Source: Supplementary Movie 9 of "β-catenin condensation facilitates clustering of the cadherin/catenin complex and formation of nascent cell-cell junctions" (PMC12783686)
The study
The authors ask whether the ability of β-catenin to form condensates, through its disordered ends, matters for how the cadherin complex is organised at the cell cortex and for making cell-cell junctions. They use purified proteins and cultured cells.

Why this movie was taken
It tests the dynamics of β-catenin in the small bright spots ("clusters") seen along the cortex. Living HCT116 human colorectal cancer cells carry mEGFP on their own β-catenin; no drug is mentioned. The single greyscale panel shows mEGFP-β-catenin at one cell-cell contact. One cluster is photobleached at time 0 with full laser power; the legend says a yellow box marks the bleached area. Imaging was every 10 s as a short z-stack (5 planes, 0.5 µm apart); intensities were measured on maximum projections, but whether the movie shows a projection is not stated. The clock is hours:minutes:seconds, from -00:00:30 to 00:06:30. Scale bar 1 µm.

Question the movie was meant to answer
Does fluorescence return at the bleached cluster, and if so how much, how fast and where, compared with the rest of the contact?

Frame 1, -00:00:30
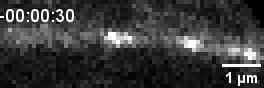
Two neighbouring colon cancer cells hold on to each other here through adherens junctions. In other work, cadherins from each cell bind across the gap, β-catenin binds the cadherin tail inside, and α-catenin on β-catenin links the complex to cortical actin. HCT116 cells carry one wild-type β-catenin allele and one lacking Ser45, which slows degradation (PMC8752093), so a soluble pool is probably available for exchange, although the tag's allele is not stated.

Before bleaching, mEGFP-β-catenin is unevenly spread along the contact: a dim continuous band links three main clusters, roughly 0.3 to 0.7 µm across and 1.5 to 2 µm apart, with a weaker spot beside the last. Clusters this close to the resolution limit may be smaller than they look, and their brightness alone cannot tell a condensate from cadherins packed by trans and cis binding or corralled by actin. A faint haze, probably cytoplasmic β-catenin, lies on one side of the contact only; the partner's side is near background, perhaps because that cell is thin or weakly labelled in these planes.

Bleaching one cluster will ask whether its β-catenin is replaced. Return could come from cytoplasmic exchange, or from complexes sliding in along the membrane; little return would mean stable retention. The unbleached clusters will serve as references for drift, remodelling and imaging-induced fading.

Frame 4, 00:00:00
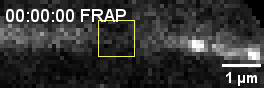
Mature-looking β-catenin clusters hold their places along the contact for the 30 s before the bleach, so they persist far longer than single-molecule diffusion would allow, although molecules could still be exchanging within them. The target cluster keeps a brighter and a weaker part throughout, so it may be two assemblies too close to separate cleanly.

At time 0 the laser destroys mEGFP fluorescence across the whole cluster and the dim band in the roughly 1 µm box, leaving it near background. The β-catenin, cadherin and α-catenin are presumably still there, with the tags dark. The two unbleached clusters stay bright, so the loss is local rather than a change of focus or disassembly of the junction; the nearer one shifts only about 0.1 µm.

Because no bright part of the cluster remains, internal mixing cannot refill it. Any recovery must come from outside: cytoplasmic β-catenin binding cadherin tails, or labelled complexes moving in along the membrane.

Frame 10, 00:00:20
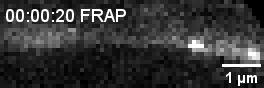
Some fluorescent β-catenin has re-entered the bleached stretch within 20 s, but it has not rebuilt a cluster. A faint, patchy signal now runs through the former gap along the line of the contact, at about a quarter of the target's pre-bleach brightness and still dimmer than much of the neighbouring band. It is present at both 10 and 20 s.

Free cytoplasmic β-catenin diffuses at roughly 10 to 17 µm²/s in these cells (PMC8752093) and should cross 1 µm in well under a second, so it probably accounts for part of this early return. Some may also have bound unoccupied cadherin tails. Sliding of complexes along the membrane probably contributes too: the contact just outside the bleached stretch is dimmer at 10 s than at time 0, sharply on the side away from the reference clusters, where it largely recovers by 20 s, and more weakly on the side facing them. Darkened complexes spreading out while labelled ones move in would do this, though the noise is too high to be sure.

Both unbleached clusters remain bright and in place, so fading or focal drift does not explain the missing spot. Clustered β-catenin has therefore not been substantially replaced on this timescale; slower exchange remains possible.

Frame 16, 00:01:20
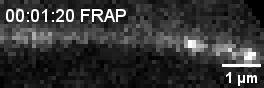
Fluorescent β-catenin stops accumulating in the bleached stretch soon after 30 s, having formed a thin band along the contact rather than a cluster. The signal rises between 20 and 30 to 40 s to about a third of the target's pre-bleach brightness, then stays near that level to 80 s, close to the dimmer parts of the neighbouring contact. By 70 to 80 s the band looks more continuous but is not brighter. Small bright points at 50 and 60 s do not last, so they are not evidence of a new cluster.

Diffusion of free protein should have finished within seconds, so a rise over tens of seconds probably reflects labelled β-catenin binding cadherin tails or labelled complexes moving along the membrane. The absence of a clear front does not separate these routes. The dispersed pool therefore seems to renew faster than the clustered one, whose bleached molecules are probably still held in place, although loss of the cluster itself cannot be excluded.

Both unbleached clusters persist, shifting together by only about 0.1 µm, while the weaker signal between them fluctuates without lasting assembly.

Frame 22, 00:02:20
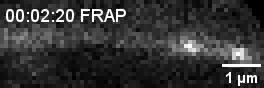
The contact's dispersed β-catenin stays at its early plateau in the bleached stretch, while the cluster still has not regained its label. From 80 to 140 s a thin, patchy band persists there at about the same low level. It rises and dips between frames, and a brighter patch at 120 s does not grow. The exchangeable pool is probably largely replaced, and the remaining deficit probably reflects darkened β-catenin held in the cluster, although dispersal of the cluster would look similar.

The nearer unbleached cluster stays bright and almost in place. The far one changes shape at 130 s, and by 140 s its peak lies roughly 0.2 to 0.3 µm closer to its neighbour, which barely moves, so this is not simply whole-contact drift. Cortical actin may be pulling the assembly, or its material may be rearranging with the weaker signal beside it. Slow molecular exchange therefore need not mean a rigidly fixed cluster.

From 110 s a faint glow also appears on the previously dark side, at the end of the contact away from the clusters. A thin labelled protrusion or a tilting of the contact there is probable, which suggests the cells' edges are still moving.

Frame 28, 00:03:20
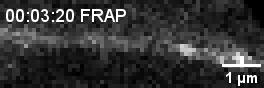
The cluster's β-catenin remains largely unreplaced more than three minutes after bleaching, which strengthens the case for a slowly exchanging population beside a mobile dispersed one. The bleached stretch keeps its dim, patchy band. Brighter points at 180 and 190 s do not hold a fixed place or grow, and by 200 s the band is a little more continuous and similar to the dim contact on either side. These points are probably small groups of labelled complexes passing through, or noise; retained dark molecules and a dispersed cluster remain indistinguishable.

Both unbleached clusters now sit closer to the bleached stretch. The far one keeps the 0.2 to 0.3 µm shift it made by 140 s, and the nearer one follows by about 0.1 to 0.15 µm at 170 s and stays there; by 200 s the contact has also bowed slightly toward the dark side. The membrane carrying the clusters is probably being moved as a unit by the cells' cortices, without the clusters breaking up. The glow on the dark side persists until 190 s and fades at 200 s, so the cell edge there is probably changing too. The nearer cluster looks dimmer at 200 s, but one frame cannot establish loss of material.

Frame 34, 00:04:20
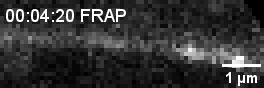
The bleached cluster's β-catenin is still mostly unreplaced after more than four minutes; the stretch is about as bright overall as it has been since 40 s. From 240 to 260 s a dim patch just under 1 µm long appears in the stretch, clearest in the last frame. Across 210 to 260 s the middle of the stretch tends to be slightly brighter than its ends, though the peak wanders. With no compact core, this could be slow exchange into retained complexes, labelled complexes gathering along the membrane, or fluctuation.

The whole contact, including the bleached stretch and nearer cluster, now lies 0.2 to 0.25 µm closer to the dark side than at the start, with a clear step at 210 s. The two cells are therefore probably shifting their shared edge while the clusters stay attached to it.

The nearer unbleached cluster shows that slow exchange does not require a fixed shape. It brightens again at 210 s, so the dimming at 200 s was not lasting loss. By 220 to 230 s its peak has moved about 0.2 µm toward the far cluster, reversing its earlier step along the contact. From 240 s it partly returns, dimmer and more elongated. Cortical actin may be stretching it or its subunits separating, though axial movement could contribute.

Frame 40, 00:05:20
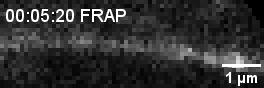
The bleached cluster's β-catenin still has not been substantially replaced after more than five minutes. The long dim patch of 260 s shrinks within 10 to 20 s, yet a weak point remains near the middle of the bleached stretch to about 310 s. A second faint patch appears from about 290 s just beyond the stretch, on the side away from the reference clusters. The central point could be a little labelled β-catenin entering the old cluster, while the other lies where no cluster was bleached; both are too dim to count as rebuilt clusters. This again fits fast renewal of a small dispersed pool and little exchange in the cluster, if the darkened cluster is still there.

The nearer unbleached cluster alternates between compact and elongated forms, so its earlier stretching was reversible, probably through small cortical forces or internal rearrangement. By 320 s it is dimmer and more spread out, and the far cluster has also weakened since 280 s. Imaging-induced fading or axial movement could explain a shared loss and would make recovery look slightly too low. The weaker patch between them comes and goes.

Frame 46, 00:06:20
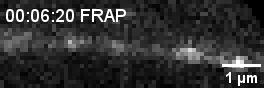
The bleached cluster's β-catenin remains mostly unreplaced past six minutes, while the unbleached clusters keep most of their label. Two weak foci roughly 1 µm apart recur from about 340 s and sharpen by 380 s. One sits near the middle of the bleached stretch and could be slow exchange into the old cluster's retained complexes. The other lies about 0.5 µm or more beyond the bleached edge, away from the reference clusters, and slides about 0.2 µm farther away by 380 s, so it is more probably newly gathered cadherin complexes. Both last longer than most earlier flickers, but neither is a rebuilt cluster.

The nearer unbleached cluster brightens and compacts at 330 s, weakens at 340 s, and fluctuates until it is brighter and broad again at 380 s. Its dimming at 320 s was therefore partly reversible, although its peaks are lower than early in the movie, and this modest fading cannot explain most of the missing recovery. Swings this quick probably combine noise, axial movement and cortical jostling rather than disassembly. The far cluster also persists, though the scale bar partly covers it. Together this fits a small mobile pool beside slowly exchanging clusters, without showing whether condensation, cadherin binding or actin holds them.

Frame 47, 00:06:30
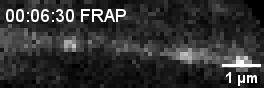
The bleached cluster's β-catenin ends the movie still largely unreplaced after six and a half minutes. The weak focus in the middle of the bleached stretch has flattened into the patchy band in this last frame. The other focus is now a compact spot about 0.3 µm across, the brightest it has been, but it lies some 0.7 µm outside the bleached stretch and has been sliding away from it. It is therefore a candidate for new or moving cadherin complexes, not for recovery of the old cluster.

The nearer unbleached cluster stays broad, with a dim tail toward the far cluster, which also persists; both references end dimmer at their peaks but keep most of their label.

Overall, a small dispersed pool renews within about half a minute, while most clustered β-catenin exchanges over longer times or not at all. Such slow turnover could come from a gel-like condensate, cadherin packing or actin anchorage; this one contact cannot distinguish them.

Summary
Adherens junctions join the two colon cancer cells. In other work, β-catenin binds cadherin tails and, through α-catenin, connects them to actin. Before the bleach (-00:00:30), mEGFP-β-catenin forms clusters along a dimmer band, and these hold their places until time 0, when one loses its fluorescence. By 00:00:20 a weak, patchy signal has returned. By 00:00:30 to 00:00:40 it reaches a low plateau, about a third of the target's pre-bleach brightness and close to the dim neighbouring contact, and it stays there. This probably reflects cytoplasmic exchange, sliding of labelled complexes, or both. No comparable cluster is rebuilt by 00:06:30. Both unbleached clusters persist while the contact shifts sideways by 0.2 to 0.3 µm and the clusters slide a similar distance along it; they end dimmer at their peaks, so modest fading or loss is likely. The simplest reading is a small mobile pool beside β-catenin retained in clusters for minutes. Condensation, cadherin packing or actin anchorage could each hold it there.

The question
Partly answered. Some fluorescence returns by 00:00:10 to 00:00:20, and nearly all of the gain is made by 00:00:40, as a thin band through the bleached stretch with no clear front from either edge. About a quarter of the lost signal returns, perhaps a third after allowing for the roughly 20% fading of the dim contact (-00:00:30 against 00:03:20, 00:05:20 and 00:06:30). The unbleached clusters remain visible, so fading or focus alone cannot explain the deficit. Clustered β-catenin therefore shows little recovery in 6.5 minutes. These figures come from one noisy contact and mix band with cluster, so they are not a mobile fraction, and dispersal of the dark cluster would look similar to retention. For comparison, E-cadherin-GFP at pancreatic cancer cell junctions is about 59% immobile, and a mutant unable to bind in cis, in trans or to actin is still about 31% immobile (PMC4728362), so retention alone does not identify the bond.

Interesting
First, this cluster recovers less visibly than the one in the study's companion movie at a free membrane (Supplementary Movie 10). There a distinct spot re-forms at the bleached site within one to two minutes and regains roughly 40% of the lost peak signal. Here only a faint, intermittent focus appears near the middle of the bleached stretch, from about 00:03:30. Binding across the contact may slow exchange. Confidence is low with one movie of each; many clusters measured at both sites, with and without trans binding, would test it.

Second, a compact spot forms outside the bleached box by 00:06:30, just over 1 µm from the original target on the side away from the reference clusters, after sliding away from it by about 0.2 to 0.3 µm. It could be cadherin complexes gathering from the dispersed pool. Confidence is low, because it is compact only at the end; longer imaging with labelled E-cadherin would test it.

Third, the nearer unbleached cluster elongates and compacts repeatedly without dispersing, notably from 00:04:00 onward, while the contact moves. Slow exchange may coexist with internal flexibility or actin-driven deformation. Confidence is moderate to low, given noise and axial movement. Faster volumetric imaging with an actin marker, with and without myosin inhibition, would test it.

Fourth, the dim band refills much sooner than the cluster, suggesting two β-catenin populations. I am fairly confident of the difference, but not of its cause. A brief dimming beside the bleached stretch at 00:00:10 hints that sliding contributes. Bleaching band and clusters separately, bleaching half a cluster, and co-imaging a second-colour cadherin would separate exchange, sliding and dispersal; mutants lacking the disordered ends would test condensation.

